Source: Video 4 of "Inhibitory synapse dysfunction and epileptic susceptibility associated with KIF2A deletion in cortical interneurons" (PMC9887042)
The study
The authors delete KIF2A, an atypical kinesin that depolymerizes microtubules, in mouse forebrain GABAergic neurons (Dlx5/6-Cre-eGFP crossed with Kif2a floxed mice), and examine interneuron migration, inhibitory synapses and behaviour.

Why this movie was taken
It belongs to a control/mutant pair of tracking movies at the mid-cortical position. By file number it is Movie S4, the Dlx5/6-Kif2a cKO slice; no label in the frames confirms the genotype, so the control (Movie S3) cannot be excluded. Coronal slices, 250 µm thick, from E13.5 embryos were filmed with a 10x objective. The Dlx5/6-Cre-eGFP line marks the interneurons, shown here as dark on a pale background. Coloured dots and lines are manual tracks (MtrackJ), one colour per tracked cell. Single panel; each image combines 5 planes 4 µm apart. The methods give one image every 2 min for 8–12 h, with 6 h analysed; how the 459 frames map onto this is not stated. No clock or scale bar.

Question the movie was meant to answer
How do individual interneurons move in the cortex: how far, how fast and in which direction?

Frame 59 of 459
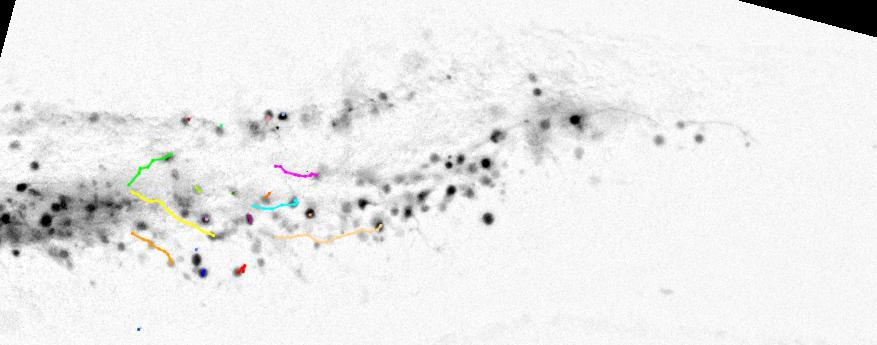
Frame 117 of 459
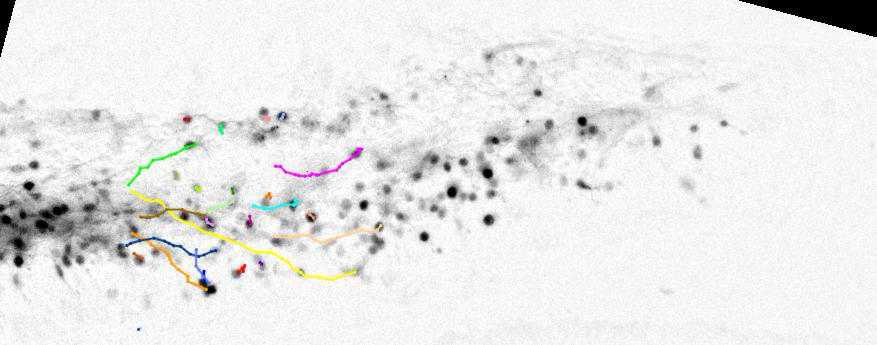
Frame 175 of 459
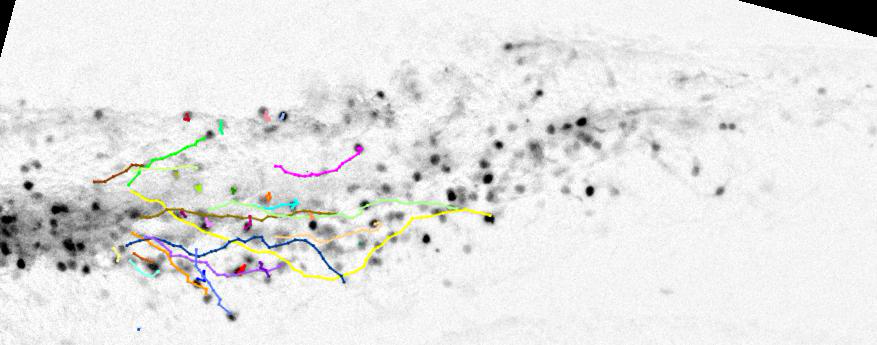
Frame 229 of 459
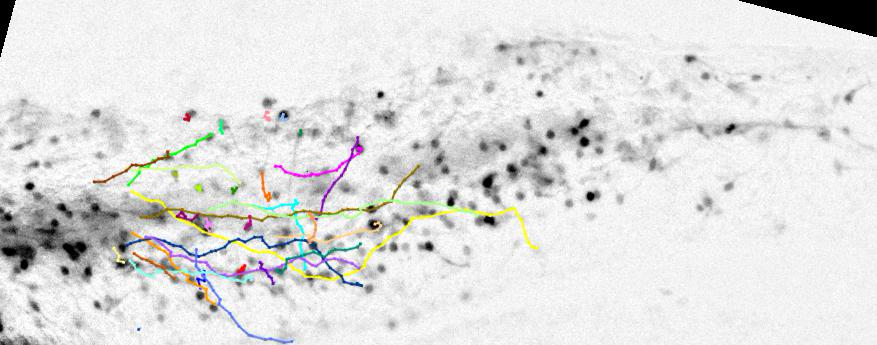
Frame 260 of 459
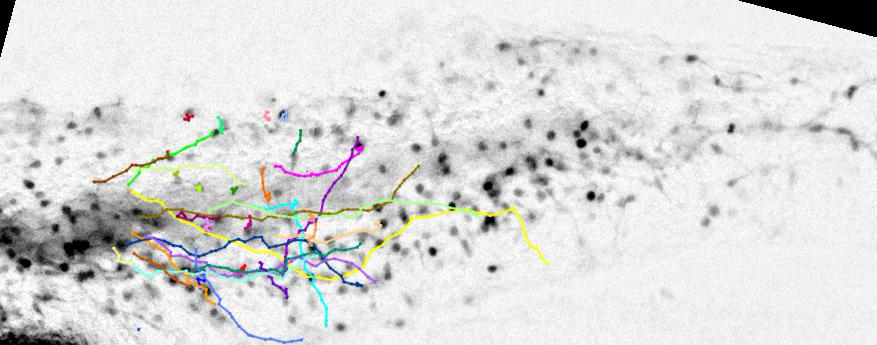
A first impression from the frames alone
A tracked cell advances early, rests for about 200 frames, then restarts nearly at right angles to its first heading. One continuous track shows a short run along the stream by frame 14 and almost no movement until about frame 211. The cell then crosses the stream to the deep flank by 249, and finally turns parallel to the stream by about 278-310. The earlier notes describe these phases but do not join them into one history. If identity is correct, a very long rest does not mean a dead or arrested cell, and a restart can carry a new direction. A cell like this would count as stationary in many analysis windows, so 'more stationary cells' could mean longer pauses rather than loss of motility.

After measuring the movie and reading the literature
Resting young neuron restarts in new direction
In a brain slice, one tracked young inhibitory neuron appears to move forward, sit nearly still for about 195 frames (roughly 6 hours), then leave at about 80 degrees to its first path, although neighbours crossing it leave its identity uncertain at two points.

Tests the claim needs but does not have: unannotated frames to settle identity, pause-length distributions in both genotypes, and restart angle against pause length. None could be run on these overlaid movies. What follows is 1 cell in 1 movie.

Interneurons entering the cortex move in bouts. The cyan-tracked cell in Video 4 advances about 45 px along the stream by frame 13, then stays within about 15 px until about 207. A thin process appears below the soma, the body follows by 212-216, and the rest site looks empty. The cell crosses about 124 px to the deep flank at about 79 degrees to its first heading. It turns parallel again at about 247-250; the reported 278 is late because the manual marker lags. No passing neighbour is seen taking over near frame 211.

Three results weaken the single history. At frames 6-11 the track meets a darker cell whose leading process already lies along the later path. At 148-154 the olive-tracked cell touches the resting one, which is dimmer afterwards. From about 192 the rest site is no darker than background in unmasked pixels, and overlays hide the path at 207-218. I put one cell through the whole rest at 65% and the full history at about 45%.

Matching Figure 3C to Video 3 suggests 1.7-2 min per frame, so the rest is about 5.5-6.5 h, near the 6 h analysis window; Movie S2's legend would imply about half that. At 2 min, the track averages about 8-11 um/h in frames 1-180, below the 15 um/h stationary limit, and 30-41 um/h in frames 129-309, so its label depends on the window. A second resting cell moves about 20 px after about 170 frames but then rests again. One control cell stops and turns, more briefly.

It does not follow that the mutant's stationary excess, 59% versus 21%, consists of long pauses. The automated comparison failed, there is one tracked slice per genotype, and this movie's genotype is inferred from its number. Cause of the pause and of the turn is untested.

The paper plots distance, displacement, speed and direction, not pauses or restarts. The nearest opened work shows interneurons pausing and then resuming or turning back, and others turning sharply; pause length is known to be under genetic control. What remains is one unusually long example of known behaviour and a caution about the stationary class.

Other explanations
1. Swap at 148-154: the resting cell leaves along the olive path and the arriving cell takes its place (25%). For: contact and dimming then. Against: some dark soma stays under the cyan marker through the crossing in every frame inspected. Under this rival the rest before restart is only about 55 frames, under 2 h.
2. Early swap at 6-11: the track begins on the faint cell and continues on the darker one (30-35%). For: the darker cell's leading process lies along the later path. Against: a faint cell overtaking would look similar. The early run is rightward either way.
3. Swap at restart (15-20%). For: rest-site contrast is lost before 207 and the path is covered at 207-218. Against: no approaching body is seen in frames 200-212 and a process extends from the site first.
4. Drift or tissue flow (under 5%): cannot give a 124 px single-cell path.
5. A KIF2A-specific longer pause: not testable here; one tracked slice per genotype, no valid pause comparison, genotype inferred from file number.

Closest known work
Nearest: PMC1950908 (2007, passages opened): Dlx5/6-Cre-EGFP interneurons at E16 pause on radial glia contact and then go through or turn back; others turn from tangential to sharply radial. Same: pausing cells resume, and cells reorient sharply. Differs: the passages read give no multi-hour rest tied to restart angle.
PMC5847171 (Silva 2018, passages opened): E13.5 interneurons alternate pauses and movement; the CCP1 mutant has shorter pauses and altered cortical invasion. Same: pause length under genetic control in slices. Differs: short cycles, not one long rest with a turn.
PMC11412908 (PAK3, passages opened): longer nuclear resting phases slow interneurons; variants change tangential-radial reorientation. Differs: rest and turn not linked in one cell in the passages read.
PMC3236753 (passages opened): neonatal marginal zone in vivo, 40.8% of cells scored stationary, multidirectional migration.
PMC10538647 (review, passages opened): summarises regulated pausing.
PMC7556871 (not opened, abstract opening only): longer stationary phases reduce neuroblast migration.
Left as new: only the single long example linking a rest of about 6 h to a turn of about 79 degrees.

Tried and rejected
Colour-clustered extraction of all tracks with pause gaps: 84 and 172 fragments, gaps dominated by compression noise and overplotting. It listed long gaps in the control movie too, so it gives no support to a mutant-specific pause and is not used either way. Fixed-pixel intensity at the rest site: no contrast from about 192. Phase correlation of the right-hand field: inconsistent because cells enter. Late-leg tracking after frame 316: tracker reverses, not used. Further literature searches found no closer match.

